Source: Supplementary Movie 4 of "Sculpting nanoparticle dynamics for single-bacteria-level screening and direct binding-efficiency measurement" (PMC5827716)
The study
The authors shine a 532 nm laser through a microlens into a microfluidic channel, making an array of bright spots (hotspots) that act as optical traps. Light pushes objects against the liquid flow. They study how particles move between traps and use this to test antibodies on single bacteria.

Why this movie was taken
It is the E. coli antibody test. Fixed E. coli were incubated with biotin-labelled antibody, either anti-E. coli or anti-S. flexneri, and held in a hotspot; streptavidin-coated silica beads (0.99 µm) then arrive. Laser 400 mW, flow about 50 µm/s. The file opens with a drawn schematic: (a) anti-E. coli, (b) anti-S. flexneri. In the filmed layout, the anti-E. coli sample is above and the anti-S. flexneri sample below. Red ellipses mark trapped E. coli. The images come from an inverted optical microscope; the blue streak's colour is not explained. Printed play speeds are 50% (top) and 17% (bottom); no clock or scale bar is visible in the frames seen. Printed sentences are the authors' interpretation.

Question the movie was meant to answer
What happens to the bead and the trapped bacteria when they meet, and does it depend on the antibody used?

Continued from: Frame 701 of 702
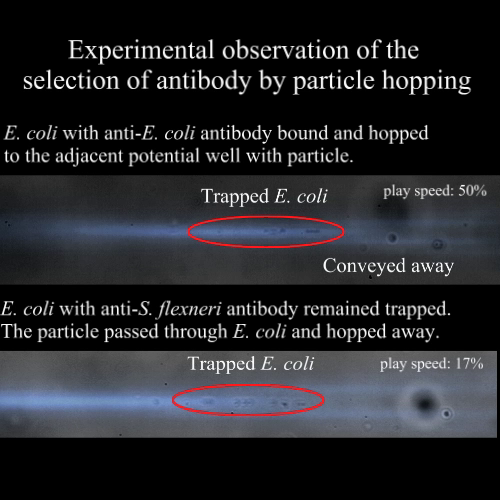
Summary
Fixed E. coli cannot swim, so light, flow and any molecular tether set their movement. An antibody gripping the envelope offers biotin to the bead's streptavidin; known avidity would make such a link durable. Frames 1–25 only draw this prediction. By frame 301, cells sit in the hotspot, presumably with light balancing drag. Light drives beads toward them and into both groups by frame 343, both slowing on the way.

From 345 to 361, the anti-E. coli bead covers a tiny dark dot and a ringed body, then meets a dark body. The ringed body is left behind, but the dark body disappears and a dark nub rides on the bead's leading rim from 359 for about two bead widths. The anti-S. flexneri bead meanwhile uncovers an elongated cell. By 441, both beads have left cells behind. The anti-E. coli bead slides along a lengthwise rod (441–465) and has released it by 531. Both beads then move away, and all clearly resolved cells remain. The anti-E. coli bead stays lopsided to 701. No visible clock allows these to be given in seconds.

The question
The movie answers partly. With anti-S. flexneri, the bead passes the cells and leaves them trapped, shown by frames 361, 441, 531 and 701; this fits little or no binding, although passing at another depth would look similar. With anti-E. coli, the printed claim is that a cell binds and travels with the bead. The frames do show a small dark body carried on the bead's leading rim (359 to about 379) and a bead that was concentric before contact but lopsided afterwards (517–701). No resolved rod leaves, the carried body may have been dropped, and the lengthwise rod was released (531). Pushing by the bead could also carry a cell briefly. Antibody-dependent capture is therefore supported but not demonstrated, and the control bead's faster real-time travel, assuming equal magnification, leaves contact time as a confounder.

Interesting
First, a small body travels with the anti-E. coli bead, and of three faint bodies in its path at most two are later found in the trap (301 versus 701). A ringed body that appears behind the bead by 401 may be the carried one or another. I am confident that something was carried and unsure that it was bound. The authors' Movie 1 describes one particle trapped by light focused by another, so an unbound cell might be held in front of a bead. Cutting the laser, to see whether bead and cell drift together, would separate these.

Second, the anti-E. coli bead releases a rod after long overlap (441–531). Antigen or accessible biotin may vary between cells or along one envelope, or the surfaces never met. I am confident of release, not its cause. Fluorescent streptavidin on the cells plus depth imaging would separate these.

Third, cells in both samples end slightly shifted opposite to bead travel (343 versus 701). Some anti-E. coli cells began to slip before the bead arrived, and the shift continues after both beads have gone, so the balance of flow and light probably changes slowly, with the bead at most adding to it. Cells in the companion S. flexneri movie slip the same way. I am fairly sure of the shift and less sure of its cause. Tracking cells with no bead, and with uncoated beads, would test this.

